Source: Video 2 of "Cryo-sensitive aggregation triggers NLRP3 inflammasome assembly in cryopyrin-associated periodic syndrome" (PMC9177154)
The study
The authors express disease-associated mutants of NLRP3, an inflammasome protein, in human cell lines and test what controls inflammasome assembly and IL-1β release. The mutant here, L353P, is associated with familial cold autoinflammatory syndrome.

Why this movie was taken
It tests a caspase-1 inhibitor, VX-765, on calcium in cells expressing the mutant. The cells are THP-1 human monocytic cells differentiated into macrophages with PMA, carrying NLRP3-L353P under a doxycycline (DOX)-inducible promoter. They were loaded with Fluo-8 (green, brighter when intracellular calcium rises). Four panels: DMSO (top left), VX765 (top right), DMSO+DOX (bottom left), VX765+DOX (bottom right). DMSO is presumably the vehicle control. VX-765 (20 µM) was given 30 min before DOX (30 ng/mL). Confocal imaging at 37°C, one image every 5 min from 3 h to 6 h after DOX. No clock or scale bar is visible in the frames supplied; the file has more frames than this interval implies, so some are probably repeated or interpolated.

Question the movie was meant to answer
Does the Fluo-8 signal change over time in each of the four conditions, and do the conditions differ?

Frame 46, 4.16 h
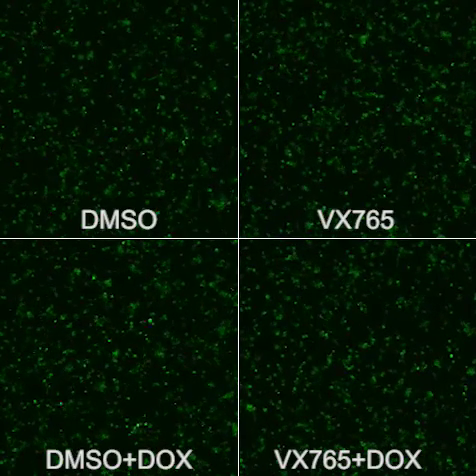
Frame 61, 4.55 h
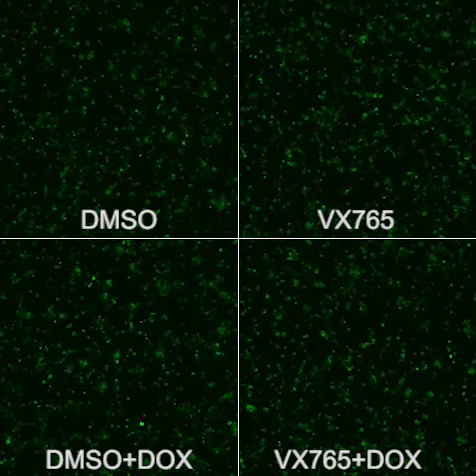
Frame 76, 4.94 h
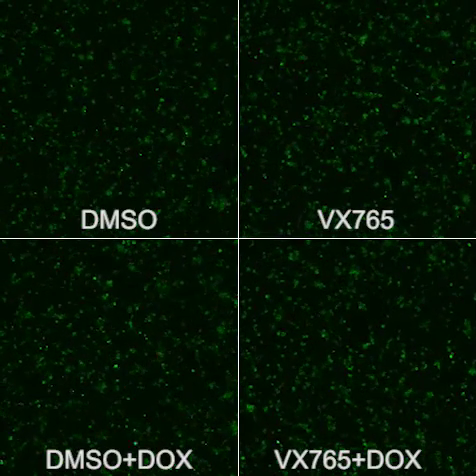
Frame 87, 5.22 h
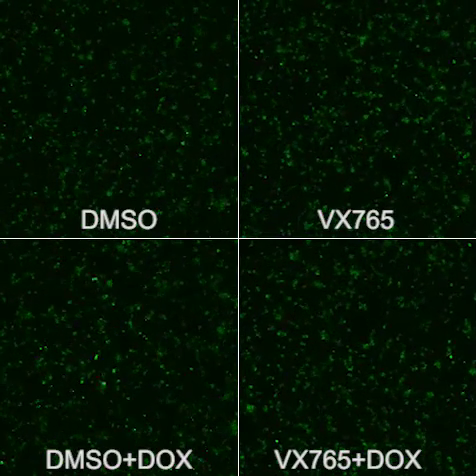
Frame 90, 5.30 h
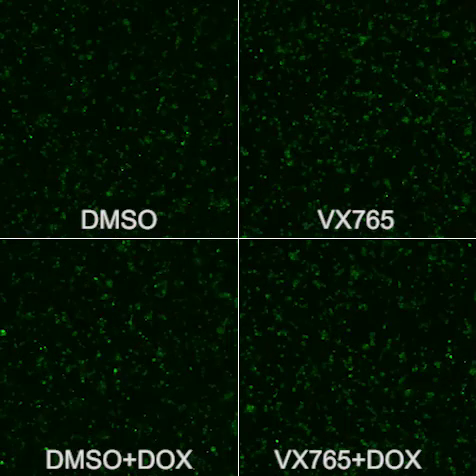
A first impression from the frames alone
L353P produces brief, cell-by-cell calcium flares that VX-765 largely removes, with no population-wide rise. Seen: from about 3.9 h isolated macrophages in DMSO+DOX brighten, usually for one or two images. My earlier count was about 78 flares at some 59 places, against none in DMSO, two in VX765 and four in VX765+DOX. Most cells never flare and the diffuse signal falls. Known: gasdermin D pores can admit calcium, and inflammasome assembly is close to all-or-none in each cell. Inference: most visible calcium entry lies downstream of caspase-1. A whole-field mean would miss or even invert this response, because the mean falls most where flares are commonest.

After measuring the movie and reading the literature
Mutant NLRP3 calcium flashes blocked by caspase-1 inhibitor
In one field of macrophages switched on to make a disease form of NLRP3, about one bright spot in five flashes with calcium over three hours and a caspase-1 inhibitor removes nearly all the flashes; the source paper already counts them cell by cell.

Cells making the L353P form of NLRP3 do not brighten together. At 81 of 414 bright spots in DMSO+DOX a flash occurs during the three hours, against 2 of 392 in DMSO, 4 of 432 in VX765 and 6 of 398 in VX765+DOX. Most flashes last one five-minute image, and few come before about 3.8 h. The excess holds at three absolute thresholds and when thresholds are scaled to each panel's brightness. Brightenings outnumber dimmings 176 to 6 and drift is below a pixel. A purely relative rule, prone to dark-pixel noise, shrinks the difference to about 2.5-fold. This is one field per condition.

Video 1 repeats the induced flares: 80 of 489 spots with calcium and DOX, none of 161 with DOX but no calcium. Its uninduced calcium-containing field also flares, at 35 of 430, and exceeds DOX under the relative rule. VX-765 is not in that movie.

What is seen is that VX-765 nearly removes the flares. The cause is untested here: no knockout, death marker or speck reporter. The paper supplies most of the rest: need for extracellular calcium and coincidence with ASC specks, flare before dye loss and SYTOX entry, and a lower cumulative count without CASP1, although Figure 7G's labels run the other way. The best explanation is therefore asynchronous caspase-1 activation followed by calcium entry. Gasdermin D as the main route is no better than even: I found no GSDMD test in the paper, and trovafloxacin points partly to pannexin 1, though GSDMD loss blocks early calcium influx in another pyroptosis model.

The reader's remark about averages is half right. DMSO+DOX fades most (54%), but DMSO fades 43% with almost no flares, and the paper's ratiometric assay shows a modest bulk DOX rise. That assay also shows VX-765 lowering the signal without DOX, so the drug is not wholly specific to the mutant response.

None of the core is new. Figure 7A-C gives subtraction images, time-point frequency and cumulative counts for this experiment, and the text cites Video 2 for it.

Whether some flaring cells survive stays open. Of 64 scored spots, 48% dim below half, against 20% of matched spots, but a wider window shows no extra dimming. Repair of gasdermin pores is already known. There is no sign of spread between neighbours.

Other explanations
1. Pannexin 1, not gasdermin D, is the main caspase-dependent route: about 30%. For: trovafloxacin halves the cumulative count (Fig 8B). Against: flares occur although Methods place 1.25 mM probenecid, itself a pannexin inhibitor, in Fluo-8 imaging; VX-765 sensitivity also holds without probenecid (Fig 8 supp 1). Untested in this movie.
2. Compression noise, drift or moving cells: <3% for the DMSO+DOX excess. Against: 176 to 6 polarity, drift 0.7 px or less, excess holds with brightness-scaled thresholds. It probably supplies many weak events in all fields at >35 and under the dF/F rule.
3. Ordinary macrophage calcium spiking plus field-to-field variation: about 9%. For: 35 of 430 uninduced spots flare in Video 1. Against: 2 to 6 flaring sites in each of three control fields here, and the paper calls its data representative of two or three independent experiments.
4. VX-765 acting apart from the mutant on dye or calcium: partial contributor, about 20%. For: it lowers Fura2 without DOX (Fig 7 supp 1A), and both VX765 fields fade less. Against: CASP1 loss also lowers the cumulative count (Fig 7H).
5. Spread between neighbours: no support. Observed pairs within 4-10 px and one image: 1, against 2.9 by chance, p = 0.95; lowest p in DMSO+DOX 0.08.

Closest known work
Nearest: PMC9177154 (source, opened): same movie, same cell-by-cell count, same conclusion. Left as new: nothing in the core finding.
PMC6294780 (de Vasconcelos, opened): single macrophages show Fluo4 rise 6-15 min before PI entry in Nlrp1b/NLRC4 pyroptosis; GSDMD loss prevents early calcium influx after LPS transfection. Differs in trigger, species and having a GSDMD knockout.
PMC12501301 (ALIX, opened): THP-1 cells can remove gasdermin pores and survive; nigericin, no single-cell calcium movie in the passages read.
PMC10847128 (CAPS NLRP3 mutants, opened): constitutive inflammasomes cleave gasdermin D; no calcium result in the passages returned.
Rühl et al. 2018: known here only through the source paper's citation; not opened.

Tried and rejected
Neighbour-to-neighbour spread: no clustering in DMSO+DOX or Video 1. Repeat flaring: 3 repeats against 8.8 by chance at >50 in DMSO+DOX, but 12 against 9.0 (95% range 4-14) in Video 1 Ca(+)DOX and 5 against 1.7 in uninduced Ca(+), so no consistent pattern; 25 recurrent sites at >35 are not separable from crowding. Post-flare dimming: absent with a 7x7 window, present at the spot core, so method-dependent. Relative dF/F counting: favours dark-pixel noise and reverses the Video 1 DOX comparison; reported, not relied on. Biological reading of the frame-90 step: rejected, shared by all panels of both movies.

